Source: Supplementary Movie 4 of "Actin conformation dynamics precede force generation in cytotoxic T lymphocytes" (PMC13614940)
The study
The authors express two F-actin-binding probes derived from utrophin in primary mouse cytotoxic T lymphocytes (OTI CD8+ T cells), as a readout of differing actin filament conformation, and combine them with traction force microscopy during migration and immune synapse formation.

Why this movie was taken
It is one of a set comparing a DMSO control with three cytoskeletal inhibitors. Here the cells were treated with CK666 (100 µM, added half an hour before imaging and kept in), which inhibits Arp2/3, the complex that makes branched actin. The cell sits on a soft ICAM-1-coated polyacrylamide gel (2.17 kPa). Yellow: eGFP-utrnWT, the wild-type probe. Magenta: mApple-utrnLAM, a mutant probe with altered F-actin binding. Cyan: 0.2 µm fluorescent beads embedded in the gel. Single merged panel, spinning-disc confocal maximum intensity projections; 11 frames, printed clock 0 to 100 s (about 10 s apart). Scale bar 5 µm.

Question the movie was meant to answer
With Arp2/3 inhibited, what do the cell's shape, protrusions and movement look like, and how are the two actin probes distributed over time?

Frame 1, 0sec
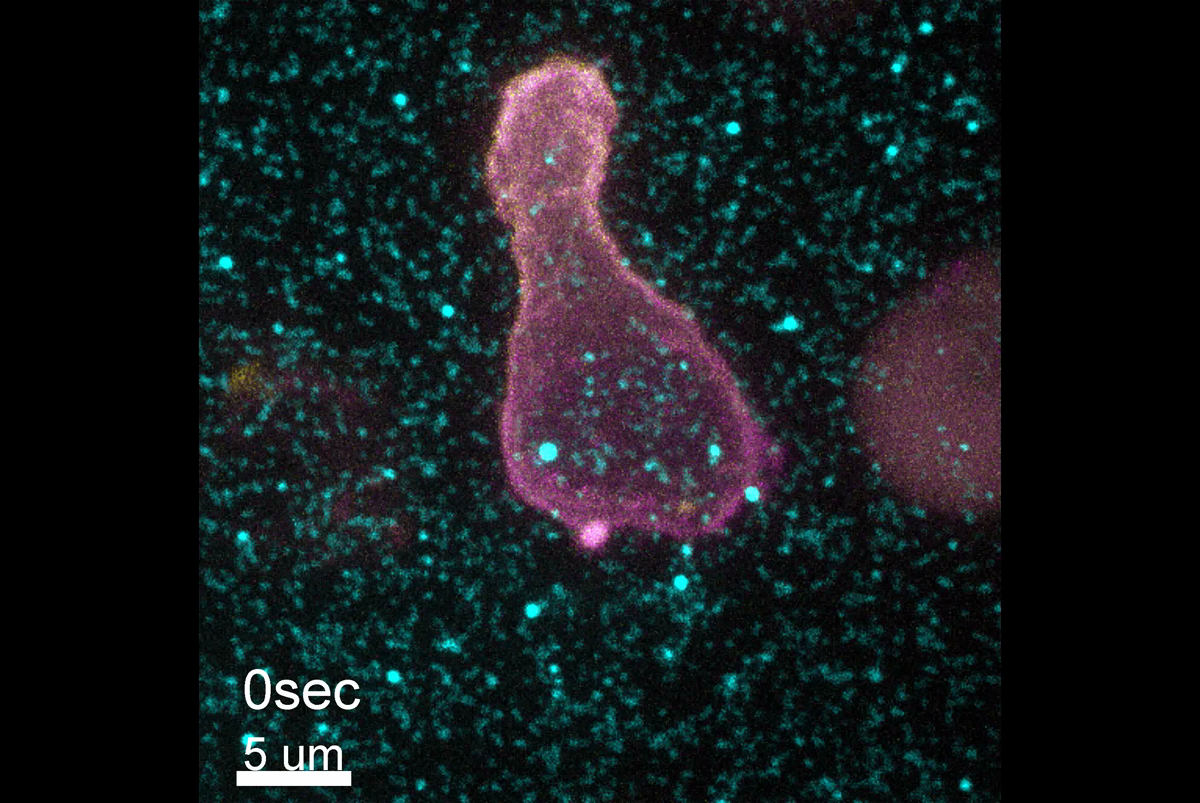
A cytotoxic T lymphocyte crawls by coupling its actin cortex to ICAM-1 through the integrin LFA-1. Arp2/3 normally builds branched actin that pushes out a broad, thin front, while formin-built filaments and myosin II stiffen and contract the cortex and rear. CK666 has been blocking Arp2/3 for about half an hour, so the movie asks what shape and movement the remaining actin can support. The two utrophin probes both bind F-actin, but their balance may report differences in filament conformation. Beads in the soft gel can reveal traction, though only through displacement, which one frame cannot show.

The cell is already strongly polarised, about 20 µm long, with a wide body narrowing through a neck into a rounded lobe. Both probes line the cortex, but utrnWT is relatively stronger in the lobe and neck, while utrnLAM dominates around the wide body. The body's dim interior probably holds the nucleus. The smooth outline lacks an obvious ruffled lamellipodium, as expected without branched actin. The lobe could be a blunt, pressure-driven front or a trailing uropod; only movement will tell. A small knob rich in both probes sits at the wide end, perhaps a bleb or retraction remnant. The neighbouring cell is round, with diffuse probe signal.

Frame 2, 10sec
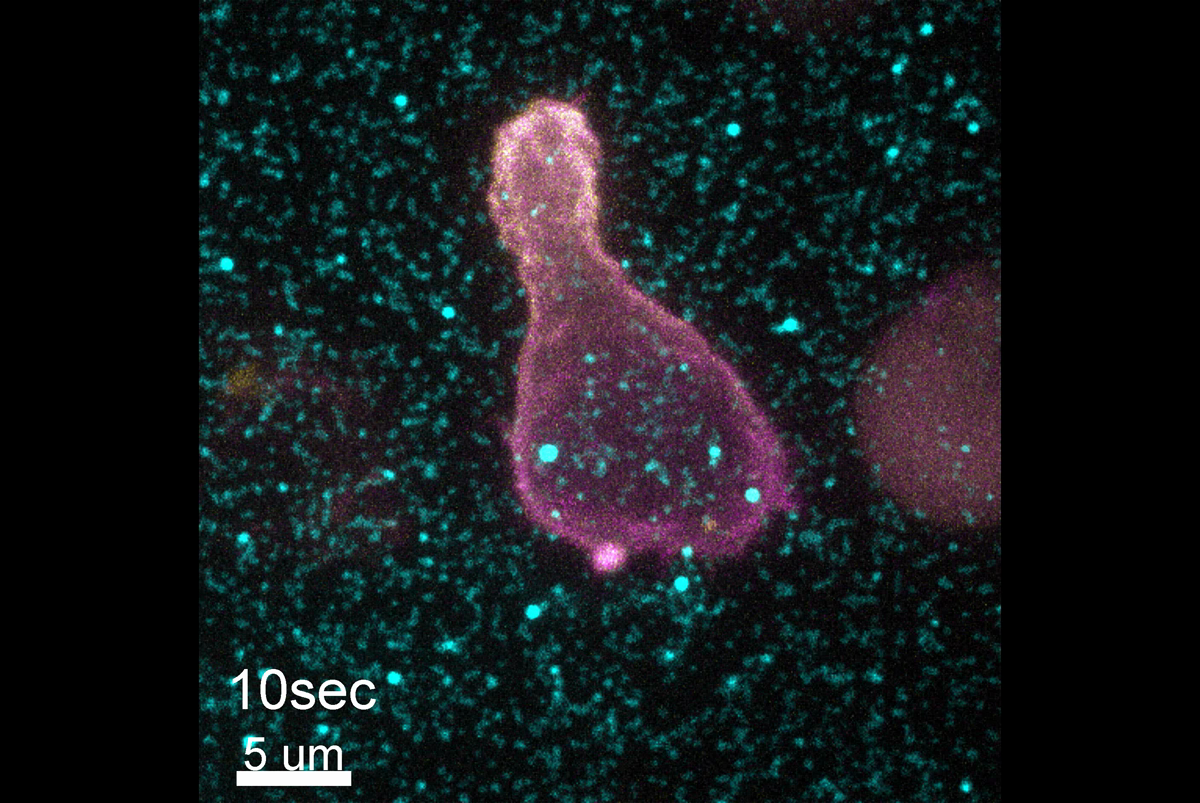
The T cell is migrating with its wide body in front, so the lobe is the trailing uropod. The lobe's tip pulls in by nearly 2 µm while the wide end advances about 1 µm, and the gel beads stay almost still, so this is cell movement rather than stage drift. With the rear outpacing the front, the cell shortens slightly. The lobe also narrows, and both probes brighten along its cortex, as expected if myosin II is contracting and compacting the rear actin, though myosin is not imaged. A fine spike at the lobe's tip may be a retraction fibre still holding to ICAM-1.

utrnWT is therefore relatively enriched at the rear and utrnLAM at the advancing front. That front remains blunt, without a broad lamellipodium, so movement continues despite CK666, probably driven by rear contraction and formin-built actin. The knob travels forward with the front, which argues against a retraction remnant. No clear bead displacement is visible by eye, so traction is probably small.

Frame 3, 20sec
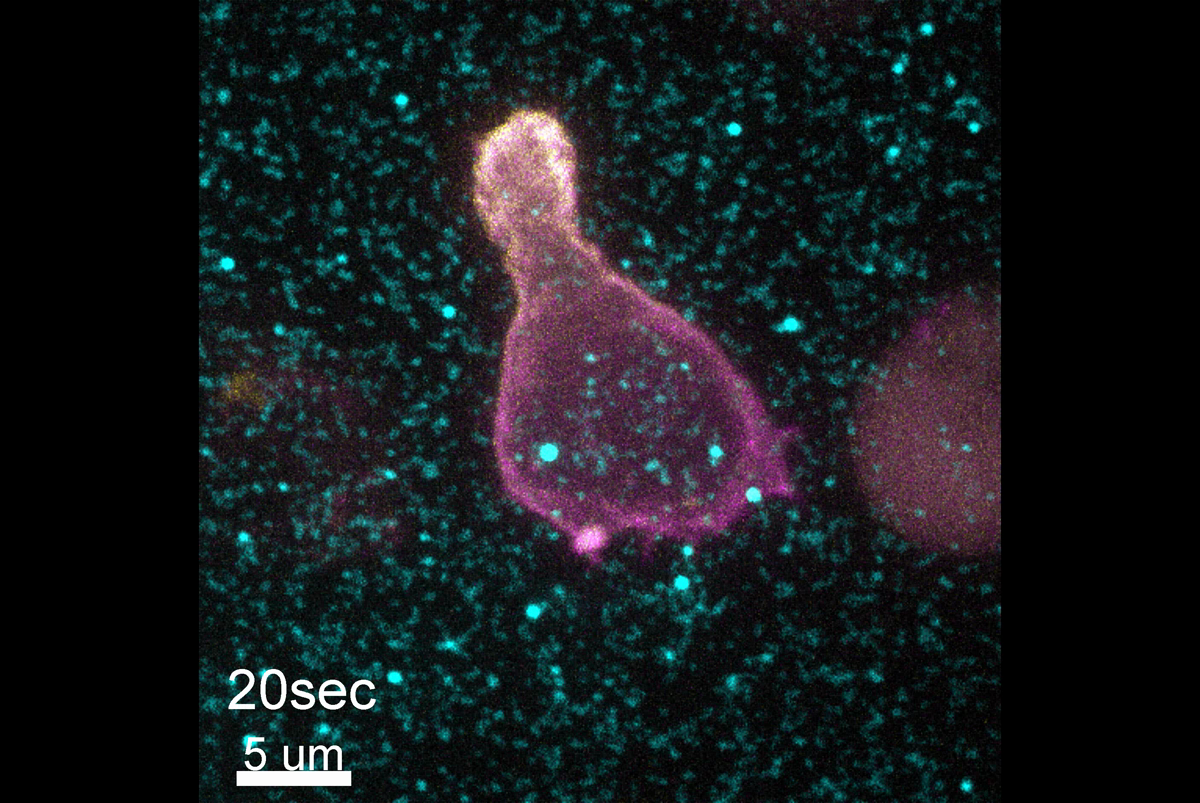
The T cell now contracts from both ends instead of moving forward. The wide end, advancing a moment ago, pulls back by about 0.7 µm and carries the knob with it, while the lobe tip draws in by roughly 0.5 µm. The cell shortens by more than 1 µm as its body and lobe also shift sideways, away from the round neighbour. The front has lost ground, but one backward step does not reverse the cell's polarity: the lobe is still retracting like a uropod, and utrnLAM still marks the wide end. In migrating neutrophils utrnLAM is likewise biased toward the leading edge compared with utrnWT (PMC7688639).

Thin spikes rich in utrnLAM stand out along the withdrawing edge, most clearly at the side facing the round neighbour. They are probably retraction fibres held by ICAM-1 adhesions, though formin-built filopodia, which need no Arp2/3, would look similar. utrnWT brightens in the lobe's cortex while utrnLAM there does not, consistent with selective accumulation of utrnWT-favoured actin as the rear compacts. The probe asymmetry survives a reversal at the wide end, so utrnLAM enrichment does not simply mark an advancing edge. The beads still show no obvious displacement.

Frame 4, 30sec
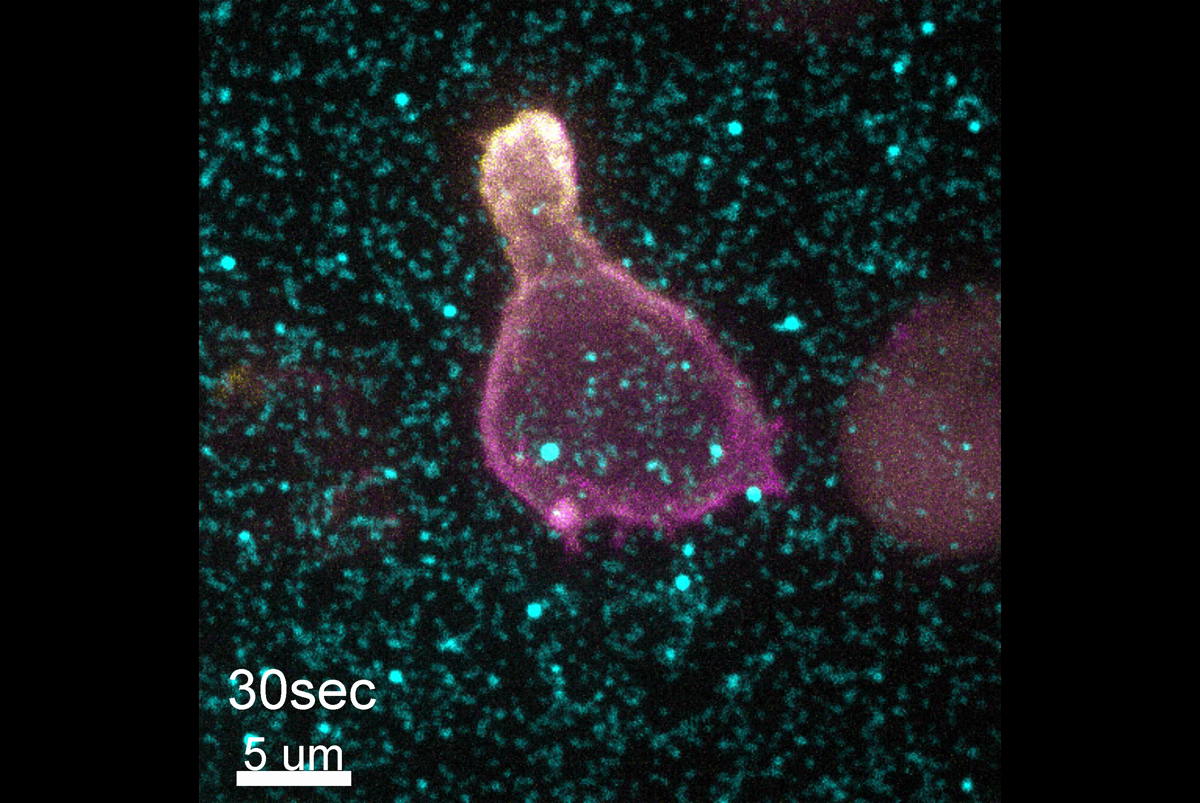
The T cell's wide end keeps withdrawing, for a second interval, while the lobe tip now holds its place. The knob is drawn about 1.7 µm inward and sideways, leaving short utrnLAM-rich tethers behind it. The spikes facing the neighbour are pulled in by about half a micrometre, tips included, so they are not firmly anchored; they could be retraction fibres letting go or filopodia collapsing. The side away from the neighbour bulges by more than 0.5 µm, and the body's shoulder and dim interior, probably the nucleus, move toward the neck. The cortex is therefore probably squeezing the contents sideways and toward the lobe.

The front is losing ground without the rear moving outward, so the cell is reshaping rather than migrating. The probes argue against a switch of polarity: utrnLAM still dominates the withdrawing end, while utrnWT keeps brightening in the narrowing lobe and at its tip, as if actin there is compacting or accumulating. With beads near the spikes nearly still, any pull on ICAM-1 is too weak to see by eye.

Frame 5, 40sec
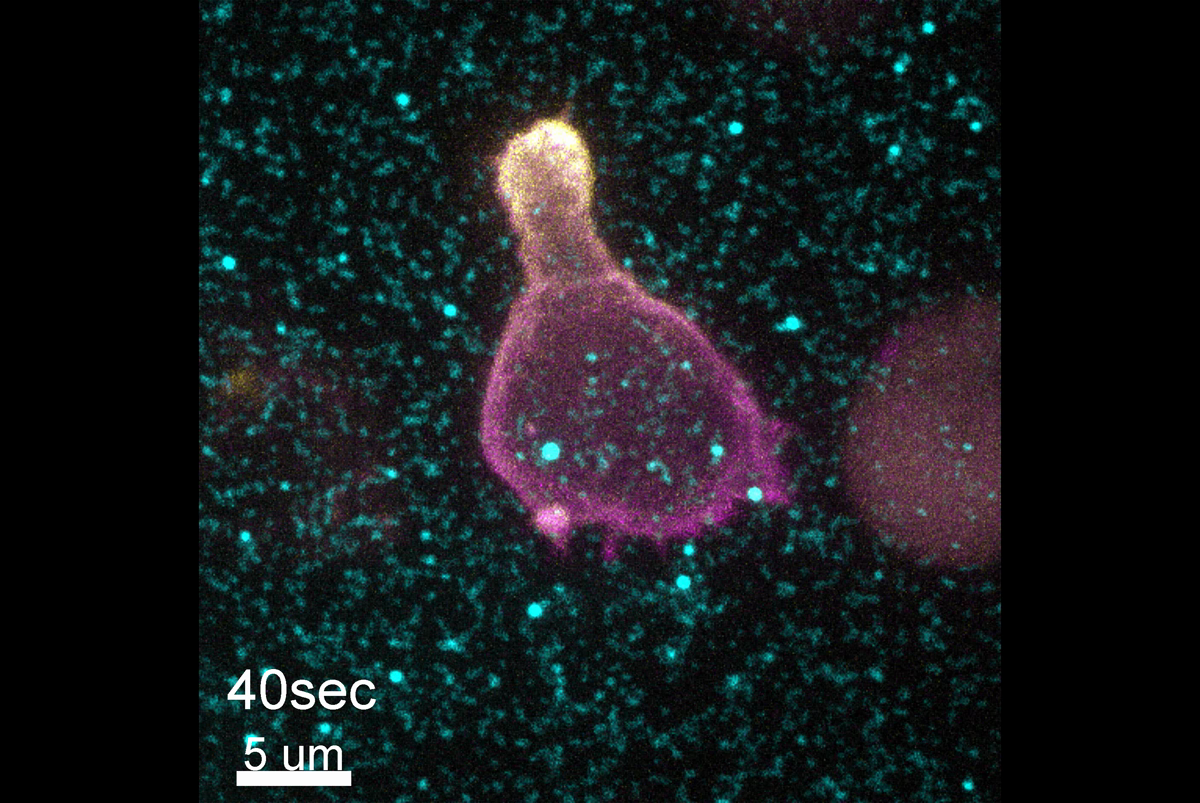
The T cell's wide end stops withdrawing and pushes out again, by about 0.5 µm, while the lobe tip draws in by a similar amount and swings about 0.7 µm toward the neighbour's side. Opposite movements at the two ends again fit a wide front and trailing uropod, although the steps are small and the front withdrew over the previous two intervals.

Short utrnLAM-rich spikes reach farther out along the re-advancing edge and at its corner facing the neighbour. Passive retraction fibres should not lengthen this way, so at least some are probably filopodia built by formins or Ena/VASP, without Arp2/3. In fibroblasts, losing Arp3 raises the formins FMNL2 and FMNL3 and induces many filopodia (PMC7882613). No broad lamella fills the gaps between the spikes.

utrnWT concentrates further into a cap at the withdrawing lobe tip, while utrnLAM in the lobe declines. A fine spike now trails from the tip, probably a retraction fibre. This fits actomyosin compaction at a rear, with the two probes parting company there. The beads still show no obvious local displacement.

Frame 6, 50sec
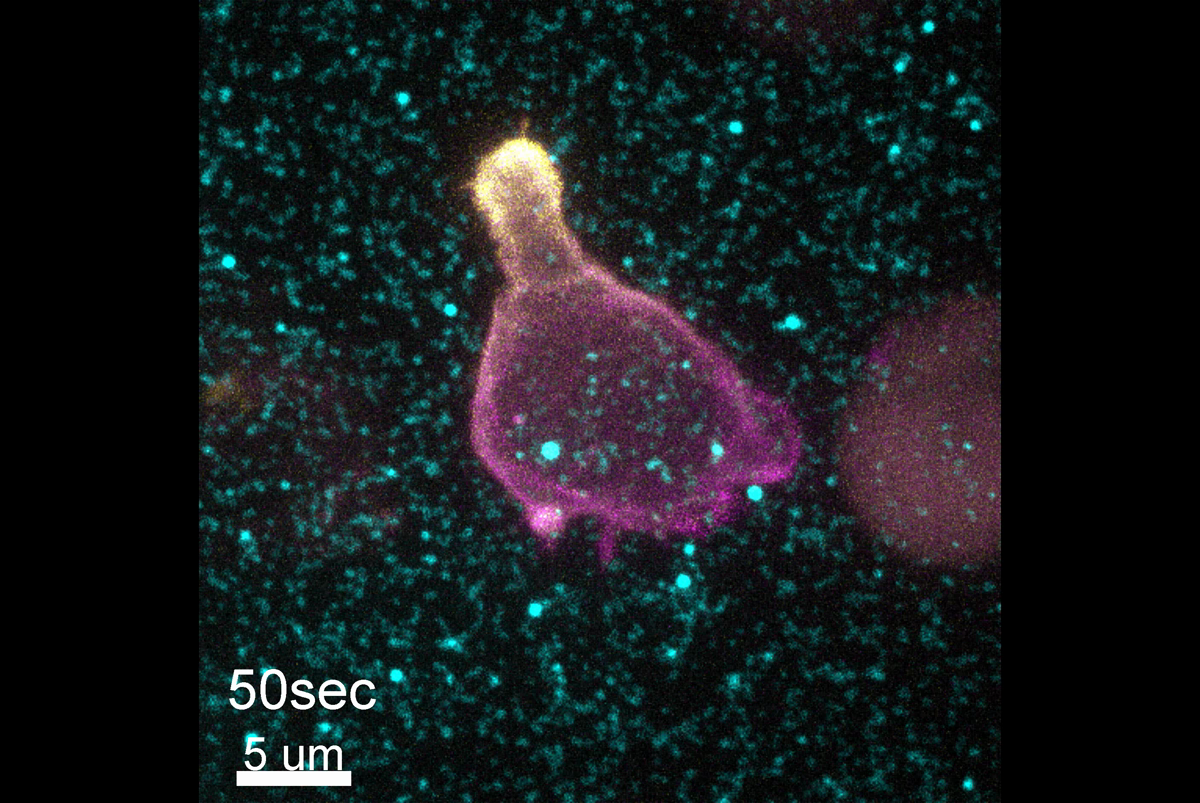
The T cell now pushes out a rounded, utrnLAM-rich protrusion beside its neighbour, filling a gap between spikes where none was filled before. The original cortex still shows as a line behind its smooth rim. This suggests a bleb, with pressure lifting membrane off the cortex and new actin forming beneath it, although a thin sheet from residual Arp2/3 activity would look similar.

The wide end does not advance as a whole: the edge next to this protrusion withdraws and most short spikes disappear, while one lengthens slightly. Meanwhile the lobe draws in by about 0.8 µm and swings about 1.3 µm away from the neighbour, the body widens, and the utrnWT cap brightens and spreads down the lobe's sides. Rear actomyosin contraction could compact this actin and supply the pressure.

The lobe's tip spike travels sideways with it, so it is probably not the anchored retraction fibre I proposed, unless that broke and another formed. The beads still show no obvious displacement.

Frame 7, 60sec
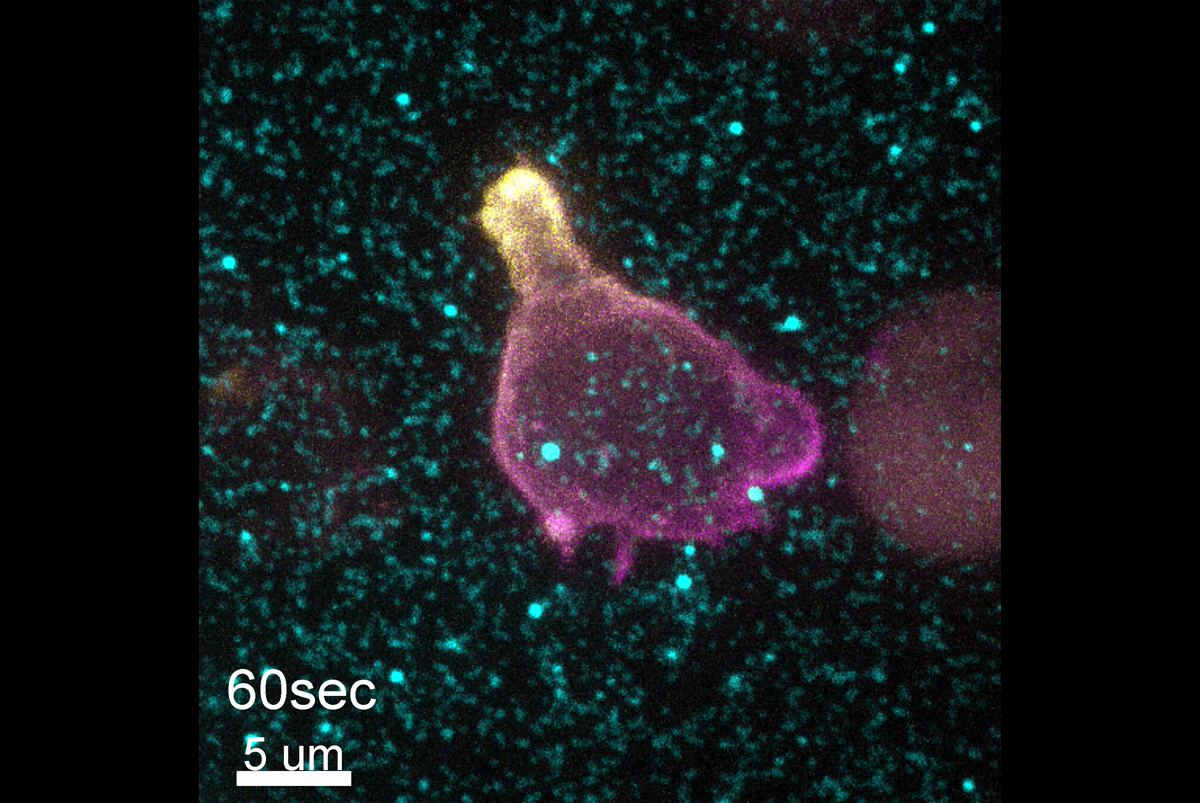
The T cell now moves as a unit, its front steering toward the neighbour while its rear follows. The rounded protrusion extends about 1 µm farther, the lobe tip draws in by about 1.1 µm, and the opposite flank moves inward by nearly 1 µm. Both ends moving together, with the beads nearly still, supports the reading of a wide front and trailing uropod.

The old cortex line across the protrusion's base fades while utrnLAM strengthens along its outer rim. This supports a bleb whose former cortex dissolves as new actin assembles under the membrane; cytotoxic T cells depleted of Arp3 also make such rounded, transient protrusions at the front (PMC7028084). A sheet built by residual Arp2/3 activity remains possible. The adjoining edge also advances with short spikes, and the longest spike reaches about 1 µm farther out, so it is probably a growing filopodium.

The narrowing lobe keeps its strong utrnWT enrichment, which now extends along its sides toward the neck, consistent with actomyosin contraction pushing the body forward. utrnLAM continues to fade from the lobe.

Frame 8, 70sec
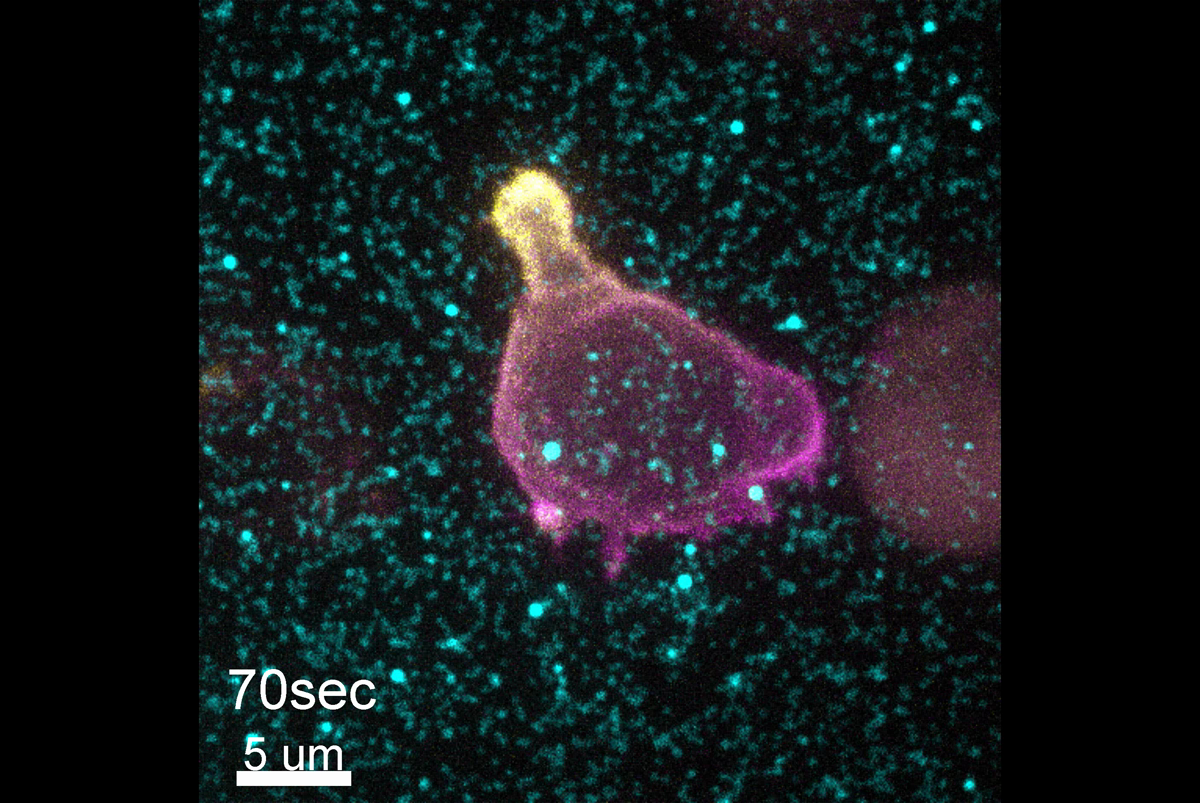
The T cell's forward movement nearly stalls, and it spends this interval reshaping its rear and front. The neck narrows by roughly 0.4 µm beneath a rounder lobe, while the lobe swings about 0.3 µm toward the neighbour's side and its tip draws in only slightly. utrnWT becomes more confined to the lobe, fitting local actomyosin constriction and actin compaction. The curved actin line across the base of the neck, already present in earlier intervals, is now broader and sets off the dim interior more clearly; it is probably cortical actin behind the nucleus, although neither nucleus nor cortex depth is resolved here.

At the front, the rounded protrusion stops extending, flattens and merges with the body, keeping a strong utrnLAM rim. A bleb whose growth ends once a new cortex forms would behave this way. Short utrnLAM-rich spikes appear at its lower corner; since that edge has pulled in slightly, they could be retraction fibres or new filopodia. The knob is drawn in by about 0.7 µm and the longest spike shortens slightly, so the front advances piecemeal rather than as a lamella. The beads remain nearly still.

